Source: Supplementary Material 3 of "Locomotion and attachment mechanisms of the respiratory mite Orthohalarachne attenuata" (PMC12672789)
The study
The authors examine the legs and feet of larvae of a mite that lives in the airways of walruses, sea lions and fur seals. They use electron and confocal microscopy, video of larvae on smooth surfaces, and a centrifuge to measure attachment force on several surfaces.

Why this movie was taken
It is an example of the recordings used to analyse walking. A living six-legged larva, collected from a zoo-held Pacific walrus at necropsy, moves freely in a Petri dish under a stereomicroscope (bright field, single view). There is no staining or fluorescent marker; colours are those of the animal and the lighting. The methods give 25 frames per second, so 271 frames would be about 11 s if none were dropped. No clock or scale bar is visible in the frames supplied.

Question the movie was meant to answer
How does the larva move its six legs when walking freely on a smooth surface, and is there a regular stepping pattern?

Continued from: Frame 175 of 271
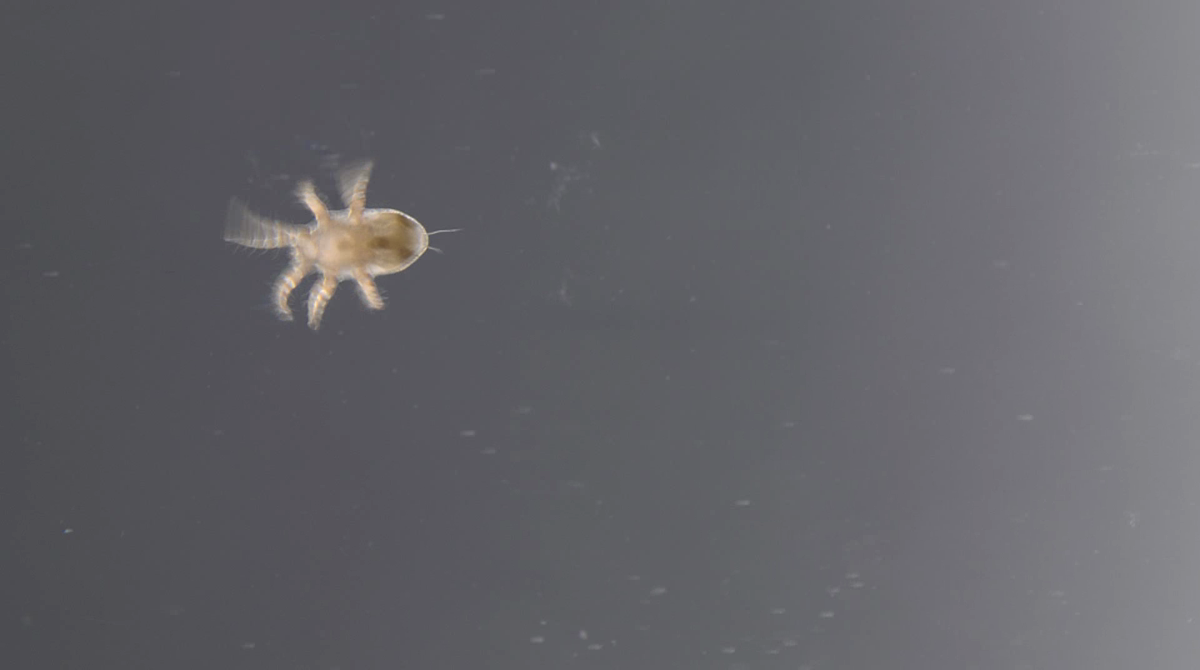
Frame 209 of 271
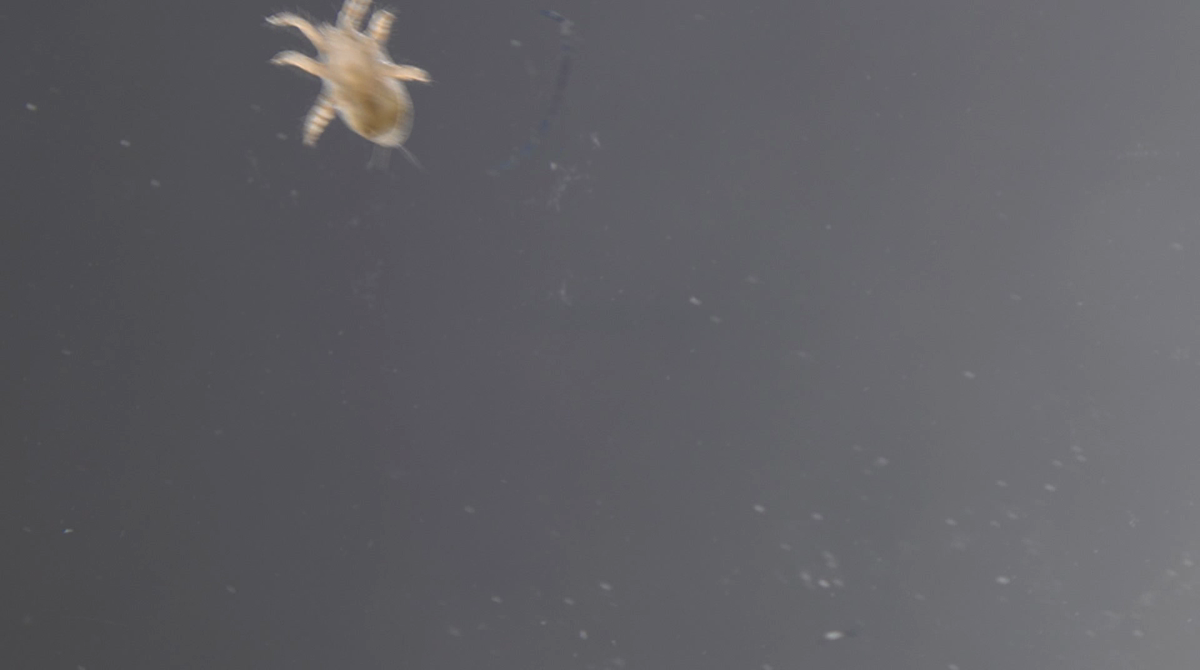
The larva reverses its steering while walking: it veers about 25° to its left by frame 183, its first marked left turn, then swings roughly 90° to its right, fastest between about frames 192 and 207. Debris patterns keep their orientation as they drift, so the animal turns, not the dish. It covers just over two body lengths along its curved path, at about two-thirds of its earlier speed.

Stepping continues through both turns at six to seven frames per stride, but the legs on the inside of each turn sweep through smaller arcs. In the left veer, the left middle and hind legs swing through little more than half their usual angle. In the right turn, the right middle leg drops to about half and the right hind leg to about two-thirds, while the left legs keep nearly full strokes. At 192 the middle and hind legs lie close together on both sides because the right hind leg has hardly moved back, which reads as shortened inner strokes, not lost coordination.

This supports steering by unequal strokes within one rhythm. Part of the difference is geometry, since feet on the inside of a turning body pass back less, so which muscles drive the turn stays unknown. The left foreleg reaches outward in the left turn and the right one in the right turn, so forelegs probably help set direction.

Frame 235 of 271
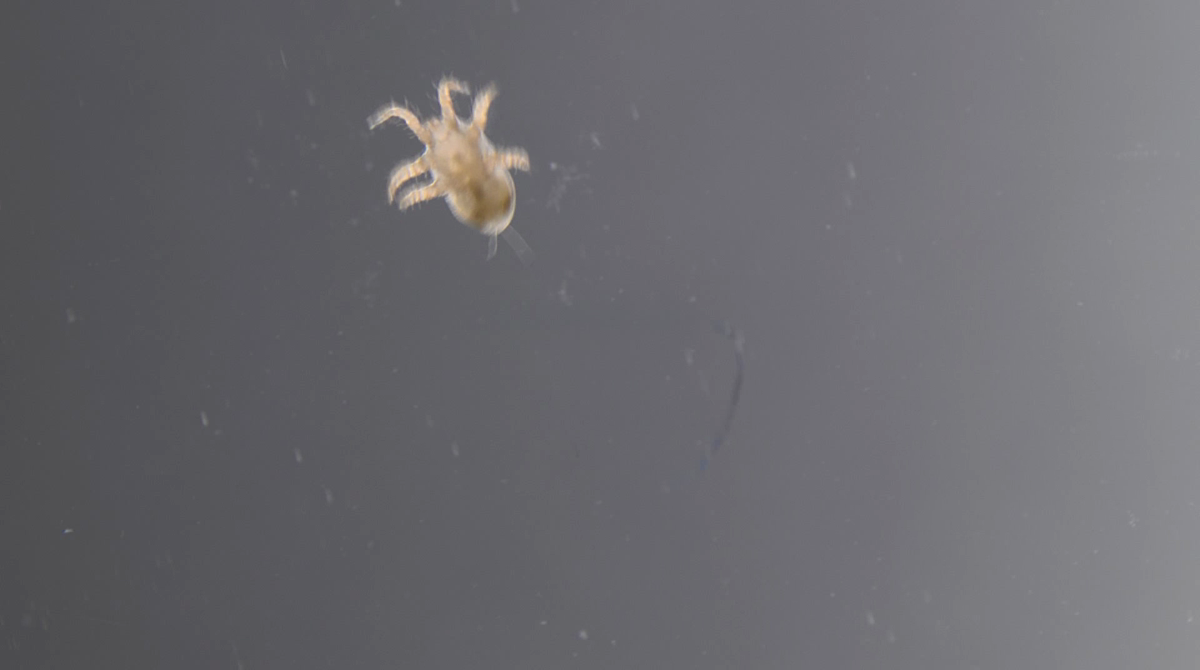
The larva holds its course with small swings to either side instead of another sustained turn. Its heading yaws by about 10–20°: somewhat right around frames 216 and 222, left by 233, and back close to where it began. These swings could be steering or body yaw from unequal left and right pushes; the tilt in the smeared frames near 218 is mostly dish movement. The tailward shift is again dish transport: measured against the dish, the larva advances between one and a half and two body lengths in about a second, slower than on its best straight run. Its left middle and hind legs close together at about 213, 221, 228 and 235, so strides now last about seven frames, and a slower rhythm accounts for part of the lost speed.

At frame 222 the dish is nearly still, so the left middle leg's broad blur probably marks its swing while the left hind leg holds. The right hind leg is still sharp but smears a frame later, so the two partners swing in close succession. At 235 the left foreleg is extended and the left hind and right middle legs are forward, while the right foreleg is curled back near the head, at the end of its own stroke. All six legs therefore fit the tripod. With the front end hidden mid-interval, full coordination cannot be checked there.

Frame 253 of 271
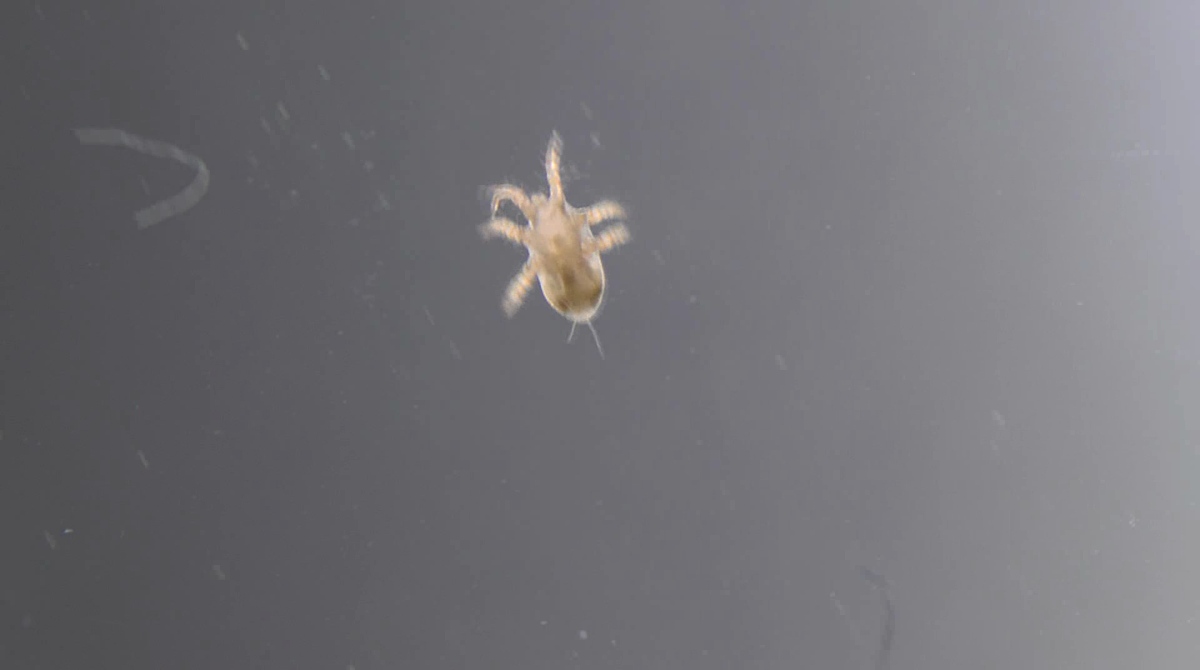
The larva is walking nearly straight with its tripods again clearly alternating. Its heading wavers by only 10–15° about a steady line, as expected of small yaw or steering corrections. Against the drifting fibre it advances about one and a half body lengths in 0.7 s, while dish transport carries it backward in view.

At frame 241 the left hind leg's broad smear far exceeds the debris streaks, so it is swinging, with the left foreleg already stretched ahead. By 244 the left middle leg swings instead; the right foreleg is already extended, but the right hind leg still trails. This staggering again suggests early forelegs within an otherwise shared rhythm. The right fore, left middle and right hind legs are then forward at 247, the opposite three at 250, and the first set again at 253, fitting about four strides per second.

The rhythm is thus quicker again than in the preceding second. Pad contact remains unseen.

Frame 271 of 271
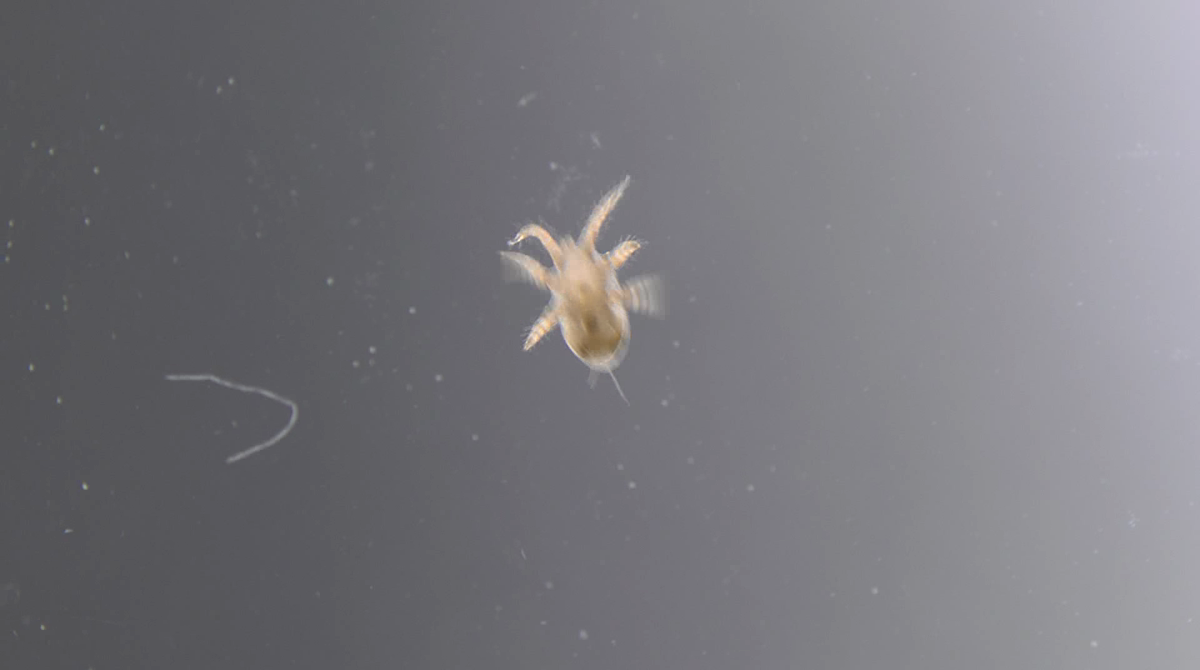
The larva walks steadily along its body axis, and its two tripods exchange roles in every view. The right fore, left middle and right hind legs are forward at 253, 259, 265 and 271, and the other three at 256, 262 and 268. Strides thus last about six frames, or four per second, and the larva gains roughly one and a half body lengths on the fibre with little change of heading.

The dish is nearly still by the end, so blur now reports leg movement. At 271 the left middle and right hind legs swing together, with the right foreleg already extended. At 262, however, the left foreleg is still sweeping after its partners have come forward, so forelegs are not always early, as earlier notes suggested; their timing varies.

The larva therefore has a regular alternating tripod with flexible forelegs. Coupled rhythm circuits in its fused central ganglion, adjusted by sensory feedback, probably produce this, but pad attachment and load remain unseen.

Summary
The larva walks almost continuously for about 11 s, probably gripping smooth plastic mainly with its foot pads. Two sets of three legs take turns: fore and hind legs of one side with the opposite middle leg. One set appears to hold and push while the other swings forward, probably keeping a triangle of support beneath the leg-bearing front body. Left-leg alternation shows within 0.7 s, and both sets exchange regularly from about 1 s on. The larva curves right (0.8–4.9 s) without stopping. At 6.2–6.4 s consecutive half-strides show planted feet and the sets swapping roles. It veers left by 7.4 s, turns sharply right at about 7.7–8.3 s while its inner legs sweep less, then makes small corrections and runs nearly straight from about 9.4 s. A stride lasts about six frames for most of the movie and up to seven or so when it is slower, giving roughly three and a half to four strides per second. It covers a little over two body lengths per second on average, about two and a half in the first long curve and about one and a half in the sharp turn. Many shifts across the view are dish transport. Dish and larva both jump by about double roughly every twelfth frame, as if single images were missing, so times and rates could be off by nearly a tenth. Coupled rhythm circuits with sensory feedback probably coordinate the legs, as in other arthropods.

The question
The movie answers this largely, though not completely: the larva has a regular alternating tripod with some freedom in individual leg timing. Frames 154–161 show it best, because one set of feet moves with the debris while the other advances, and then they exchange. Frames 111–123 catch the two sets swinging in turn every three frames with the dish nearly steady, and between frames 22 and 186 the left middle and hind legs close together about every six frames with the right pair closing in between. Frames 253–271 repeat the exchange over about three strides. Frames 168 and 262 show staggered timing within a set. Frame 192, where both sides look closed, comes in a sharp turn in which the inner legs barely sweep. One view cannot show pad contact or load, and about six frames per stride is too coarse to measure swing, stance and overlap accurately. This is also one animal.

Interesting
1. The forelegs swing early in several strides (71, 157, 161, 168) but late at 262, and reach into turns. They may probe the surface as well as walk; in related parasitic mites the foreleg tip carries a sensory organ, and varnishing it impairs host finding [PMC6520597, PMC7349574]. Confidence is moderate. High-speed video before and after blocking foreleg-tip sensilla would test this.

2. The larva turns about 240° to its right overall while its stepping continues. In the sharp right turn its right middle and hind legs sweep through about half to two-thirds of their usual angle, and in the short left veer the left legs shrink instead, so unequal strokes rather than a gait change accompany steering. Confidence is moderate that this steers it, since turning itself shortens inner sweeps, and low for a lasting right bias. It heads both toward and away from the brighter side, which argues against simple light-following. Tracking many larvae under uniform and directional light, with foot positions, would help.

3. The rounded rear extends behind all leg bases, so a tripod may leave little margin against tipping unless pads resist lifting or the rear touches down. Confidence is low. Side-view video with contact imaging from below would show rear contact and which pads are attached.

